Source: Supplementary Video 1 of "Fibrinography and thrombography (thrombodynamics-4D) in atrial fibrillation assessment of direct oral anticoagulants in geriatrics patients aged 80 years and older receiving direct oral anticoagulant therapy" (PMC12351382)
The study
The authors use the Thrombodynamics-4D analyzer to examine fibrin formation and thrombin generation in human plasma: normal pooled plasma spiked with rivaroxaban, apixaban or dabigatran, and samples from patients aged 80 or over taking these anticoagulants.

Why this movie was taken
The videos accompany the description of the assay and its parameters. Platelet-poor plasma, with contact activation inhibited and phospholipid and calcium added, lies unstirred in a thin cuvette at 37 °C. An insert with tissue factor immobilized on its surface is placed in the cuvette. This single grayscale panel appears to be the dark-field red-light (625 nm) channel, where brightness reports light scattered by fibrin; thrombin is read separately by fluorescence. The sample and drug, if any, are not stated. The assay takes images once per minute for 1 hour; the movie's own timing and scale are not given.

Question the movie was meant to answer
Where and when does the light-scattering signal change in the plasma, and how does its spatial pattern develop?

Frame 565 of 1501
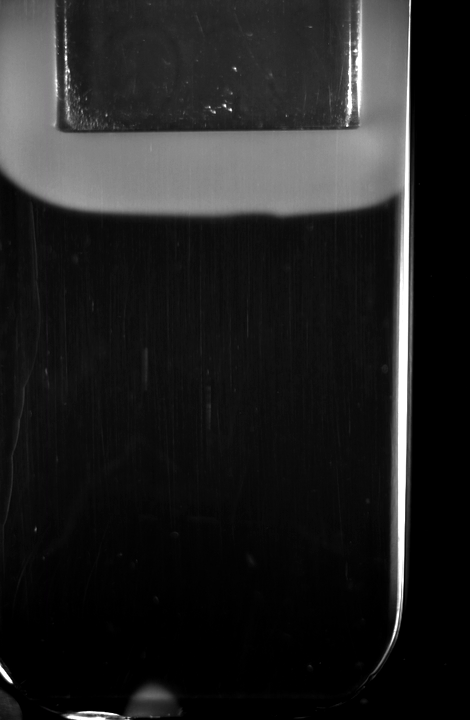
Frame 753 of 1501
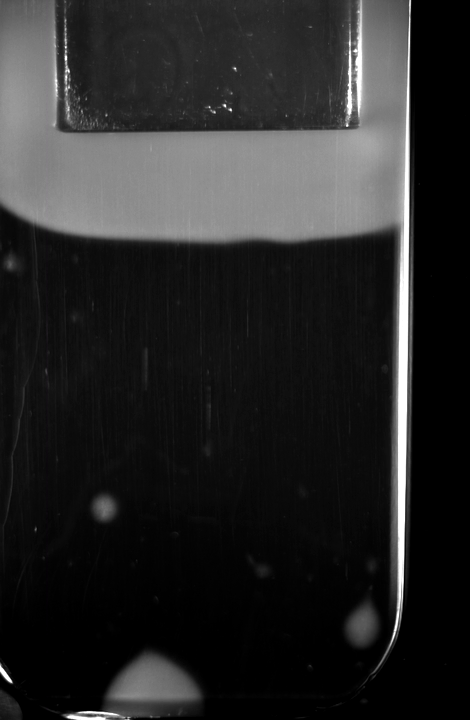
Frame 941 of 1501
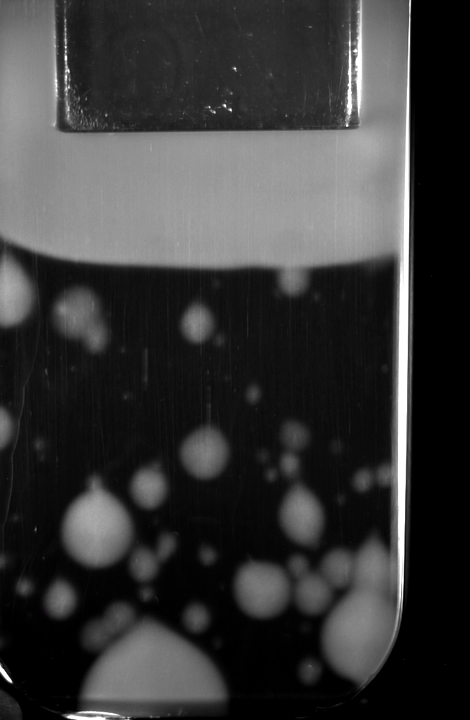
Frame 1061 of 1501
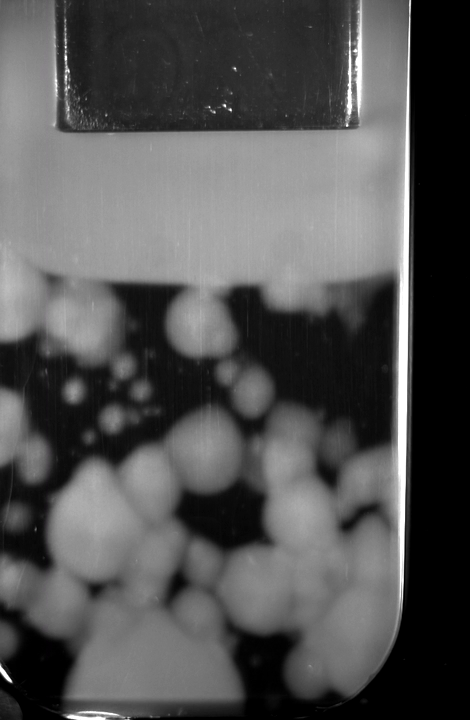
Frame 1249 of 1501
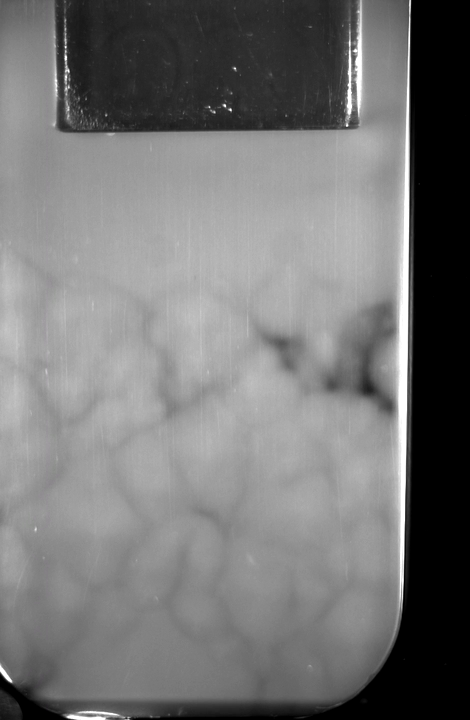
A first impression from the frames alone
Many independent clots switch on late and at staggered times while the tissue factor front is still advancing. Seen: isolated foci appear from about frame 643, multiply by frame 941, and keep arising inside shrinking liquid pockets to about frame 1158. The insert-bound front stays sharp and near-steady. Known: the assay inhibits contact activation, so clotting far from tissue factor needs another trigger. Inference: the foci may be suspended seeds (vesicles, traces of XIa or IXa) crossing a threshold at different times, or a plasma-wide slow rise in activation made visible at the most permissive sites. Small late foci crowding the last pockets hint that nucleation per remaining liquid volume rises with time, which would favour the second idea. The drug status is unknown, so this can't be called hypercoagulability in an anticoagulated sample.

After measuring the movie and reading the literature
Scattered self-starting clots in one patient's plasma
In three recordings from one elderly patient on rivaroxaban, dozens of separate clots appear one after another in liquid plasma away from the clot-triggering surface, more often per remaining liquid as time passes, which is the already known "spontaneous clotting" of this assay.

Nothing in these movies tests why the scattered clots form: there is no inhibitor, spun plasma, thrombin channel or focus-free control, and all three come from one 85-year-old man on rivaroxaban. What follows about cause is inference.

What is seen is solid. Below the insert clot, separate foci appear one after another, grow and merge: 59 in main, 76 in mmc2, 46 in mmc3 at one setting. They end about as bright as the insert clot and grow at 0.93-0.96 of its front speed in 49 tracked foci, as self-sustaining fibrin formation would. Liquid more than 40 px from any clot stays within 1 grey level of background.

The first reader asked whether foci become more frequent per unit of liquid. They do, from the early to the middle windows, in 3 of 3 movies at every threshold, and a constant rate is rejected in all three. Simulated constant rates passed through the detector fall instead. Against a steady climb, the last window rises at all thresholds only in mmc3; it rises at one of four in main and none in mmc2. Half-blind late detection could cause that plateau. Seeds with spread-out delays fit as well as or better than open-ended acceleration, so late crowding does not favour a plasma-wide rise as the reader inferred. Two other parts do not generalise: lower-half density holds only early in main, and downward drift in main and mmc3 fails in mmc2. A few foci start on a wall, a streak or a rod-like line, so surfaces may seed some. Liquid near closing clots brightens slightly before onset, so a late local haze is not excluded.

The phenomenon is in print. The source paper scores it as time to spontaneous clotting, found in 94% of patient samples, early in drug-free elderly people too, and rarer in spiked normal plasma (Figs 1F, 3E, 5D, Supplementary Fig. 1E). It cites circulating active factors with contact-activating vesicles. In that earlier work, blocking IXa or XIa prevented or strongly reduced foci in 8 of 8 plasmas. A 2020 study counted centres over time corrected for lost plasma and compared focus with front speed.

So the observation is confirmed, the preferred interpretation is not settled, and what remains new is one more patient measured in a known way. Low interest.

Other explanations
1. Plasma-wide slow activation alone, no seeds (about 7%). For: rising rate. Against: dark liquid far from clots, discrete centres; published soluble tissue factor, VIIa and Va gave uniform clotting. Not excluded, since scatter misses early thrombin.
2. Tissue-factor-bearing particles as main cause (about 6%). Published monocyte-particle clots are hundreds and slow, ratio to front 0.09, against 0.95 here; but endothelial particles are intermediate (0.22), speed definitions differ, and tissue factor inhibition mattered in 4 of 23 published patient plasmas.
3. Contact activation on walls, scratches or debris despite inhibitor (about 6% as main cause; likely for some foci). For: bottom-wall focus and a focus at a fixed streak in main, rod-shaped clot in mmc2. Against: published chamber-width test; moving foci.
4. Debris, dust or bubbles (about 1%): frame-1 specks mostly vanish by frame 43; foci grow steadily to clot brightness.
5. Shed from the insert clot (under 1%): first foci lie far from the front.
6. Rise as detector artefact: rejected in 3 of 3 geometries. Late plateau as detector artefact: not rejected.

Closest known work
PMC7259734 (opened) is nearest: same assay with added microparticles; S1 Fig gives centre number over time CORRECTED for plasma lost to earlier clots; Fig. 7 compares focus and front speed. Its erythrocyte-particle clots grew at 0.93 of front speed, like these, but that does not identify the particle here. I read the S1 caption, not its figure or text file, so whether its corrected counts accelerate is unknown to me.
PMC3909194 (opened): the phenomenon and its IXa/XIa-microparticle mechanism in patient plasma, other diseases.
PMC12758956 (opened, search passages only): DOACs and heparin in this assay; fewer spontaneous clots after nadroparin.
Left as new: only a volume-corrected focus rate in one rivaroxaban patient, a new sample for a known measurement.

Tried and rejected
Constant rate: rejected in 3 of 3, with simulated controls in all three geometries. Continued rise to the end: not established. Lower-half density as a rule: 1 of 3 movies, early only. Sinking as a rule: fails in mmc2. New foci beside old clots: detected foci lie further from clots than random liquid (quantiles 0.63, 0.69, 0.59), but near-clot foci are missed by the detector, so no inhibition is claimed. Insert brightness in a check (35.9 in main) was wrong because the background frames already held clot; replaced by raw values. A first front-speed script returned zeros, replaced by a check. Frames 786, 276 and 888 (main, mmc2, mmc3) approximate the 5% rule; not converted to minutes or used to assign doses.

